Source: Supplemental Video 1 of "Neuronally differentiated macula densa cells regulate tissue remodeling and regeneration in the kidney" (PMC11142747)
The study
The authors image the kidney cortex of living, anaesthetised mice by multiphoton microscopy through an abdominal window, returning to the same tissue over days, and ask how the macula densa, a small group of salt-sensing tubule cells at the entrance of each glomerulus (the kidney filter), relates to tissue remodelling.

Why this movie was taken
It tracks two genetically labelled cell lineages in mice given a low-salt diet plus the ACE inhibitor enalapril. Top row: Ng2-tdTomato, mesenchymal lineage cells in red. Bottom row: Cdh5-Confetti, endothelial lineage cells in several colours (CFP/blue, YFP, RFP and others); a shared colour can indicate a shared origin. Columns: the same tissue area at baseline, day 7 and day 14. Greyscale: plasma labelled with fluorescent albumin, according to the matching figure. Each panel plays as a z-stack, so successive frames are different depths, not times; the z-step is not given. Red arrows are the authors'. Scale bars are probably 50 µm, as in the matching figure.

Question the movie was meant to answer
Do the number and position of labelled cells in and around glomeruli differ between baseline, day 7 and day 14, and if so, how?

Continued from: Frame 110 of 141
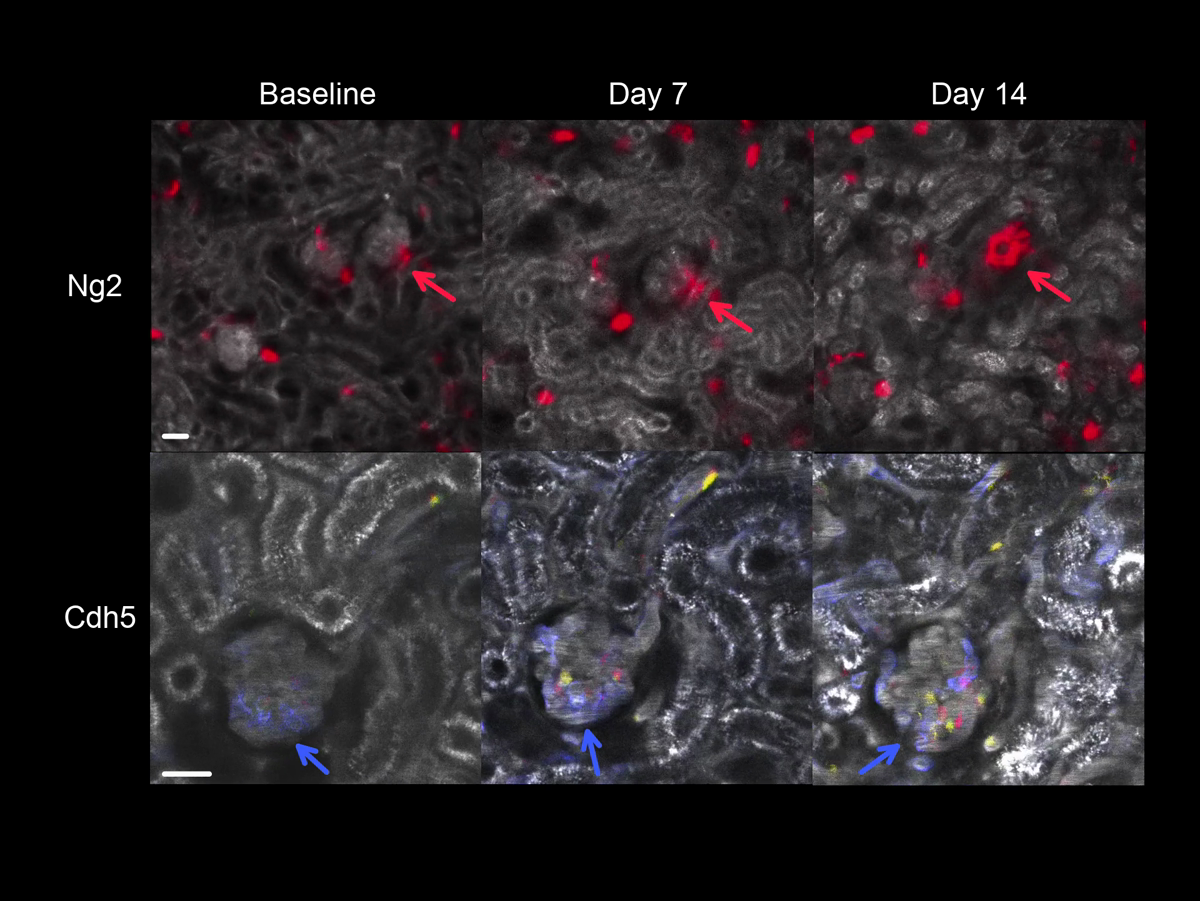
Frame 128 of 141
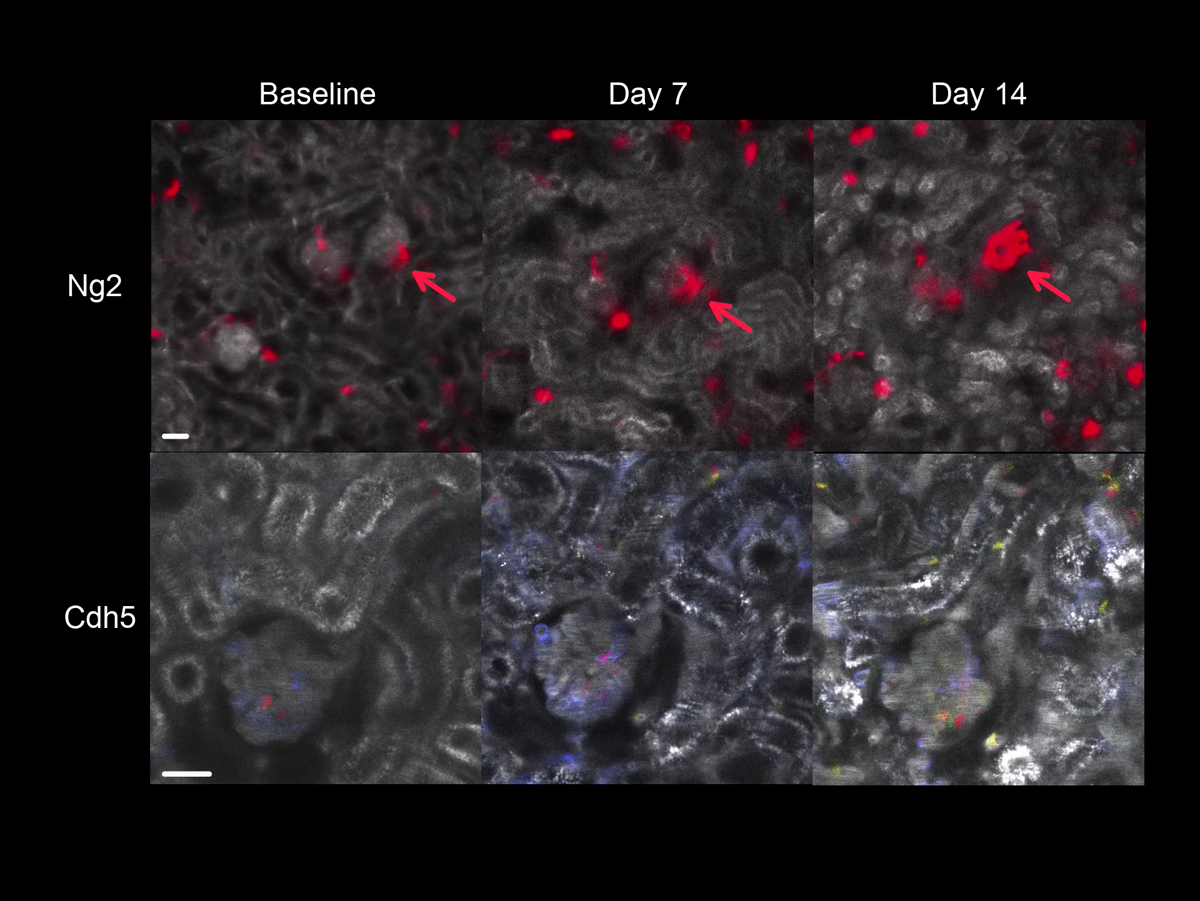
The Ng2-lineage difference holds deeper into the same glomerular region. At baseline tdTomato stays in a compact patch at the tuft edge, on day 7 the branched label gathers into a denser crescent curving into the tuft, and on day 14 the ring's unlabelled centre narrows while its lobed arms persist. A constant depth offset alone could preserve this order from section to section, so persistence is not proof. Matching day 14 to a shallower section by the neighbouring stalk gives a better test: labelled area is about 720 µm² at baseline, 2,000 on day 7 and 3,500 on day 14. The order survives, which favours real expansion of labelled territory. Neighbouring glomeruli may respond too, since the adjacent day 14 tuft now gains a labelled mass inside it, whereas its baseline and day 7 label is smaller.

In the Cdh5 tuft the days converge: CFP fades, YFP is lost on day 7 and reduced on day 14, and small RFP patches appear at baseline too. Baseline therefore already held RFP endothelium. Because label is leaving the section on every day, this convergence limits the endothelial gain to shallower loops rather than cancelling it.

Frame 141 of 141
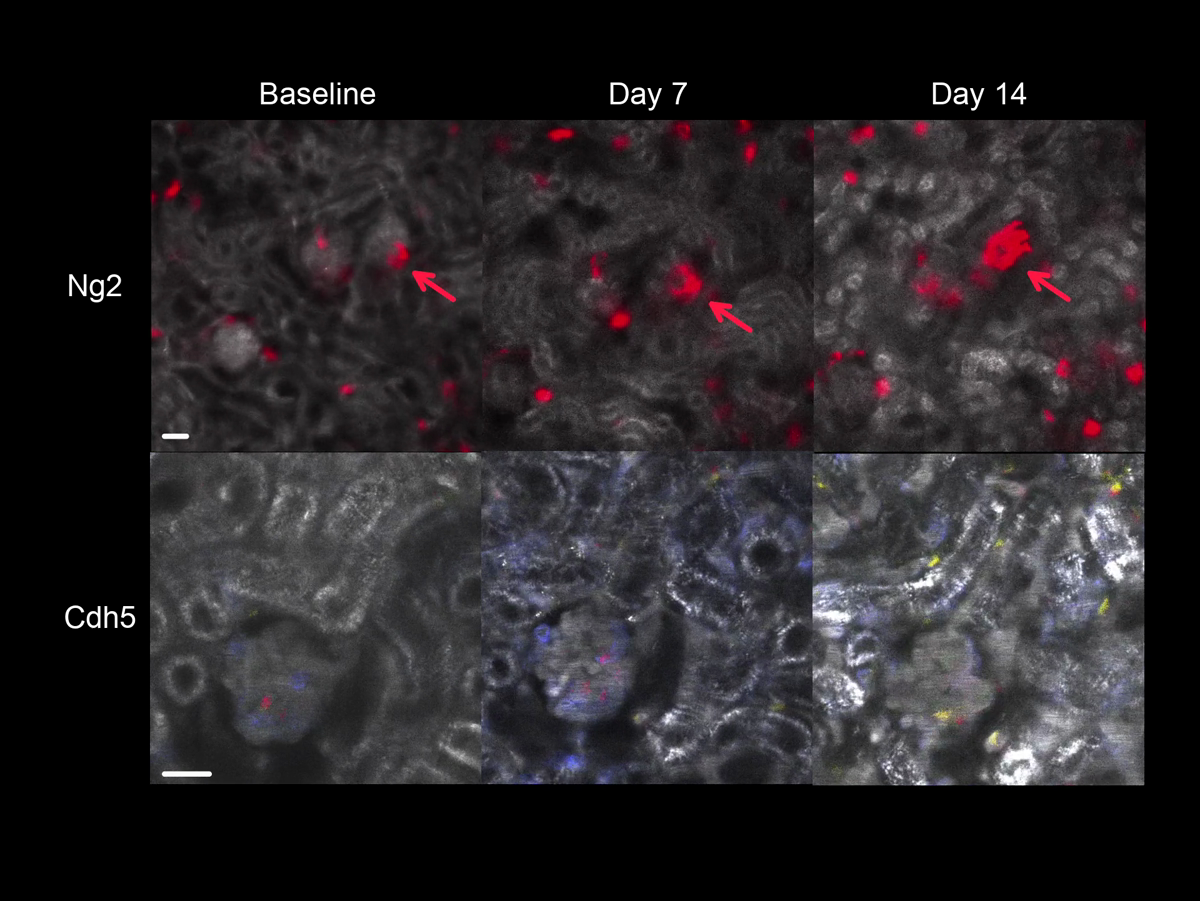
At the deepest sections, the Ng2 lineage still gives the clearer answer: labelled mesenchymal cells occupy progressively more of the arrowed glomerular region, about 780 µm² at baseline, 2,300 on day 7 and 5,200 on day 14. Baseline keeps a compact patch curving along the tuft edge. The day 7 label has opened into a C-shaped sheath around an unlabelled centre, resembling a partial version of the earlier day 14 ring. On day 14 the ring has nearly closed into a lobed mass, with only a dimmer centre, suggesting that the section is leaving a lumen or loop for labelled tissue, probably mesangium joined to the vascular pole. The three days may thus show the same sheath-like structure at different sizes. The day 14 stack is deeper, and the baseline label was still widening as its stack reached these last sections, so the full ratio is probably overstated. Division, migration and new labelling remain inseparable, and no untreated series is shown.

In the day 14 Cdh5 tuft, CFP and RFP endothelium wanes with depth, leaving a small YFP patch and an RFP trace at its edge, while baseline and day 7 retain CFP and RFP cells. No endothelial gain is evident at this depth. Outside the tuft, some CFP-channel signal overlies granular tubule epithelium and is probably autofluorescence; discrete YFP cells between day 14 tubules are better candidates for labelled capillary endothelium.

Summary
Each glomerulus filters plasma through endothelial capillary loops. Mesangial cells hold these loops together, and arteriolar muscle and renin cells control their flow. Low salt plus enalapril is known to drive macula densa and renin signalling. Here, the Ng2 lineage changed most. Around the arrowed glomerulus, tdTomato was sparse or compact at the tuft edge at baseline and reached into the tuft by day 7, ending as a C-shaped sheath around an unlabelled centre. By day 14 it formed a broad ring that nearly closed with depth into a lobed mass (frames 74-141). This suits label spreading from arteriolar-wall or renin-lineage cells into the mesangium, although those identities are inferred. When renin demand rises, smooth muscle and extraglomerular mesangial cells are known to be recruited as renin cells [PMC9338909].

Cdh5-lineage endothelium already occupied the tuft at baseline, with a CFP patch persisting on one side. The efferent arteriole carried mixed colours at baseline too, but CFP, YFP and RFP cells lined more of it on days 7 and 14. In the tuft, RFP endothelium was more extensive by day 7 and YFP by day 14 (frame 74); deeper sections converged. Many compact Ng2-labelled bodies recurred and were probably resident, but several lie within tubule walls, so not all are interstitial mesenchyme.

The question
Partly. Ng2-labelled area at and inside the arrowed glomerulus increased from baseline to day 7 to day 14: about 780, 2,300 and 5,200 µm² at frame 141. Recurring labelled structures place the day 14 stack about eight or nine sections deeper near this glomerulus, while baseline and day 7 match well. Comparing day 14 at a correspondingly shallower section still gives roughly 720, 2,000 and 3,500 µm². Merged signal prevents reliable cell counts, so the movie shows more labelled territory rather than a measured number.

Endothelial cells probably increased in the shallower half of the tuft. Summed over those sections, YFP-labelled area was similar at baseline and day 7 and roughly 2.5 to 3 times larger on day 14; RFP-labelled area was about twofold larger on day 7 and threefold on day 14. CFP area differed less. The day 14 movie shows more sections (34, against 24 and 26) and display brightness varies, so these ratios are upper guides. In other Cdh5-Confetti experiments, hypertension raised labelled glomerular endothelial cells from about 6 to 17 within 10 days, in same-colour clusters from the vascular pole [PMC8262275]. Here mixed colours argue against a single founder for all of the gain; same-colour neighbours may be clonal. Division, migration and new labelling cannot be separated. With no untreated series shown, neither treatment nor macula densa causation is established.

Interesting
1. The neighbouring Ng2-lineage tuft also carries a labelled mass inside it on day 14, smaller than the arrowed one (frames 128 and 141). The response may be shared among glomeruli but unequal, perhaps because local macula densa signals or labelled founders differ. Confidence is low, because this day 14 depth probably lies beyond the end of the baseline stack. Depth-matched counts of labelled nuclei across many glomeruli, with macula densa calcium imaging and an untreated group, would test it.

2. The CFP endothelial patch keeps its side of the tuft through day 14 (frames 38 and 74), although CFP also lines loops elsewhere on day 14 (frames 89 and 110). Glomerular endothelium may hold stable territories, with little mixing among loops. Confidence is moderate, since depth and rotation vary. Registered three-dimensional reconstructions plus EdU labelling would show whether patches persist, divide or move.

3. Tubule epithelium in the Cdh5 region carries coarser, clumped bright granules on days 7 and 14, compared with more orderly linings at baseline (frames 1, 38 and 74). Endocytosed albumin may be accumulating in lysosomes, or autofluorescence may be rising. Confidence is low, given differences in plane and brightness. Imaging before each albumin injection, lysosome staining and vehicle controls would separate these.

